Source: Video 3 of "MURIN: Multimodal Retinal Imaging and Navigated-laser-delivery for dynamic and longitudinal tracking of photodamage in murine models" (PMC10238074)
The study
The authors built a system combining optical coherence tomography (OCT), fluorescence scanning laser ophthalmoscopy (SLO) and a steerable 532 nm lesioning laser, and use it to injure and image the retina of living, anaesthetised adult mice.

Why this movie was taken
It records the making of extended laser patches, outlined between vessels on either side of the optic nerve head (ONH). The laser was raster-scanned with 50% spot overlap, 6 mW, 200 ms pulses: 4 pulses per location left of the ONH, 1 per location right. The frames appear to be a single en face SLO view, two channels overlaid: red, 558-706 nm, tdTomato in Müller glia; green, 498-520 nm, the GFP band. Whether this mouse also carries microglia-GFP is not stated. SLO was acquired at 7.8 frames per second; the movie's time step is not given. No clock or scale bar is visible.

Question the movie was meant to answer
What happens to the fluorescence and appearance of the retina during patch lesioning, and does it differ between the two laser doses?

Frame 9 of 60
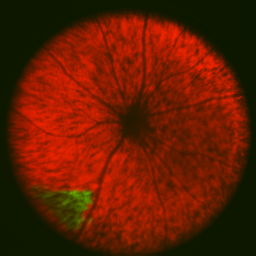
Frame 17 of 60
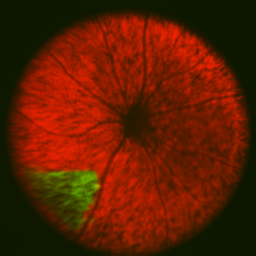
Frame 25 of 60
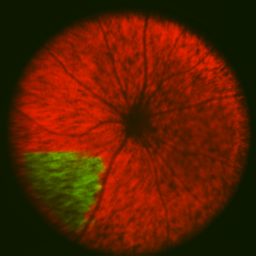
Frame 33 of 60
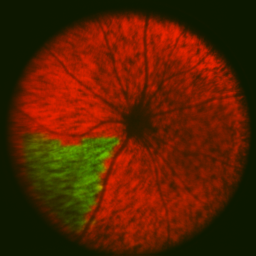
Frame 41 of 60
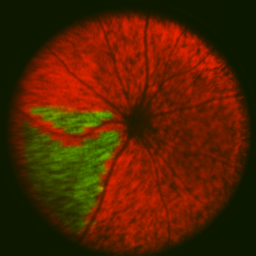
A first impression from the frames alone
The retina is pushed aside in plane as the laser patch is written, far beyond the converted glia. Seen: the lower bordering vessel and neighbouring untreated glia shift away from the growing patch, by about 2-3% of the field's width. The nerve head moves about half as far and the far side of the retina moves least. Shift falls with distance, so rigid eye drift alone does not explain it. Untreated tdTomato-bright strips are carried along, so the mechanical effect reaches tissue whose fluorophore is unchanged. Inference: exposed retina swells, lifts or changes the optical path within the recording. Pigment-epithelium heating followed by outer-retinal swelling or fluid entry is one candidate. The background does not mention lateral tissue strain.

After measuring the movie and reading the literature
Lasered retina patches shove neighbouring tissue sideways
In one movie of a living mouse eye, untouched retina and the optic nerve head slide outward in the image as a laser writes burn patches nearby, perhaps because the heated eye wall spreads and bows inward, although how much is true sideways stretch is untested.

What cannot be tested comes first. No OCT was recorded while these patches were written, so true sideways stretch cannot be separated from apparent shift caused by lift and tilt, and the mechanism is inference. The evidence is one eye.

Within that limit the motion is clear. The vessel bordering the left patch ends 9-10 px from its start (about 4% of the field), the optic nerve head about 6 px, the far right and top 2-3 px, against about 0.1 px scatter. Translation, rotation and zoom leave over 2 px rms by frame 54. Early displacement falls from 3.7 px near new burns to 0.4 px across the eye.

The motion follows the laser. Over seven epochs, adding an outward source at newly written tissue improved the rigid-plus-zoom fit by 24-52%, was outward in 7 of 7, and beat 92-98% of other positions. The best-fitting source climbed the left side with the writing, then jumped right with it. Newly written tissue diverged more than distant tissue in 6 of 6 epochs. Two results limit this: the best source sits 20-51 px toward the periphery, and some unlasered tissue near the nerve head also expands. The single-pulse side moved less per area, but came last, so dose and order are confounded.

The reader's candidate, outer-retinal swelling or fluid, is disfavoured by one OCT movie at a stronger laser setting. There the whole wall, pigment epithelium included, bows inward by nearly half a retinal thickness while retinal thickness holds. Two flanking vessels separate by 6-8%; tilt contributes, since vessel tops and shadows disagree by 5 px. Small isolated lesions in Video 1 show no lesion-centred field. I infer that heated pigmented wall expands and bows, carrying attached retina (about 55%). Mainly geometric shift remains a serious rival (about 30%): it would struggle with the nerve head's 6 px and with tissue moving away from the axis, but I have no full optical model.

The authors already title this video with retinal deformation and attribute it to local heating, describing it as a focal plane shift (Figures 6 and 7). They do not describe or measure the lateral push. The nearest independent paper opened, PMC4894600, found lateral expansion, but also constriction, around single spots in excised porcine eyes; PMC11965573 measured axial thermal deformation in living rats. Searches found no field-wide displacement during patch writing. This is a real, modest extension of a known effect, chiefly a caution for laser targeting and image registration.

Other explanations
1. Mainly apparent shift: inward lift changes the scan angle, plus globe tilt. About 30% as the main cause; a part contribution is likely. For: lift and tilt in Video 2; peripheral offset of the source; my estimate is that 100 µm lift at 20 degrees gives about 3 px. Against: the same estimate gives almost none at the near-axial ONH (observed 5.8 px) and predicts motion toward the axis, whereas tissue above and below the right patches moves away from it. Not tested with a full optical model.

2. Rigid drift, rotation or uniform zoom as sole cause. About 3%. For: a common translation is probably present (far side 2-3 px), scale reaches 1.0% at the end. Against: large residuals; source follows the writing in 7 of 7 epochs.

3. Outer-retinal swelling or subretinal fluid (the reader's candidate). About 5%. Against: in Video 2 thickness is unchanged and the RPE itself lifts. Not measured in this eye during writing.

4. Coagulation shrinkage. About 6%. For: could bow the wall inward; Figure 7 shows a fold at day 7. Against: outward source in 7 of 7 epochs.

5. Matching or focus artefact. About 1%. Against: untreated distant tissue tracked at correlation 0.85-0.97; sharpness stable.

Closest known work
Nearest overall: PMC10238074 (source, opened), same movie; reports heat-driven curvature change as bowing or focal shift, not a lateral displacement field.

Nearest independent: PMC4894600 (opened by passages), OCT displacement maps in ex vivo porcine eyes during single-spot photocoagulation. Same: laser-driven lateral expansion, larger deformation at higher power. Different: ex vivo, one spot, 1.5 mm cross-section over 2 s; it also finds lateral constriction (37.5% of spots at up to 200 mW) and cases with no lateral change (29.2% class), so outward motion is not universal.

PMC11965573 (opened by passages): in vivo rat retinal thermal deformation by phase-sensitive OCT, heating of RPE and pigmented choroid. Same presumed cause; different: transient axial path changes in a 10 ms pulse.

PMC3342180 (Müller 2012): tried, not in the open collection, not read. PMC8884196 (pulsatile mouse retinal deformation): search result only.

Left as new: field-wide, writing-linked lateral displacement of untreated retina and ONH during extended patch lesioning in a living mouse, in one eye.

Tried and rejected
- Translation, similarity and affine fits as complete explanations: rejected by residuals, though affine explains 52-88% per epoch.
- Aperture or stage drift: field edges move at most about 2.5 px, on the right side opposite to the tissue; brightness affects this estimate.
- Pure focus change: sharpness nearly flat.
- Pure radial-centre fit without a rigid term: in left epochs often hit the search boundary, and for short right-patch intervals scored poorly (0.50-0.65). Replaced by the rigid-plus-source test.
- Video 1 control: residual 0.14-0.45 px in most intervals but 0.89 of about 646 px at the end, a broad gradient not centred on the new lesion.
- Middle vessel in Video 2: lost after frame 90, not used.
- Single-column OCT thickness dips to 60-83 px: read as surface-detection failures where the inner retina darkens; excluded.
- Mid-left vessel in the main movie: lost after conversion (correlation below 0.4).
- A dose effect free of writing order: cannot be separated here.
- First script failed on an unsupported argument.

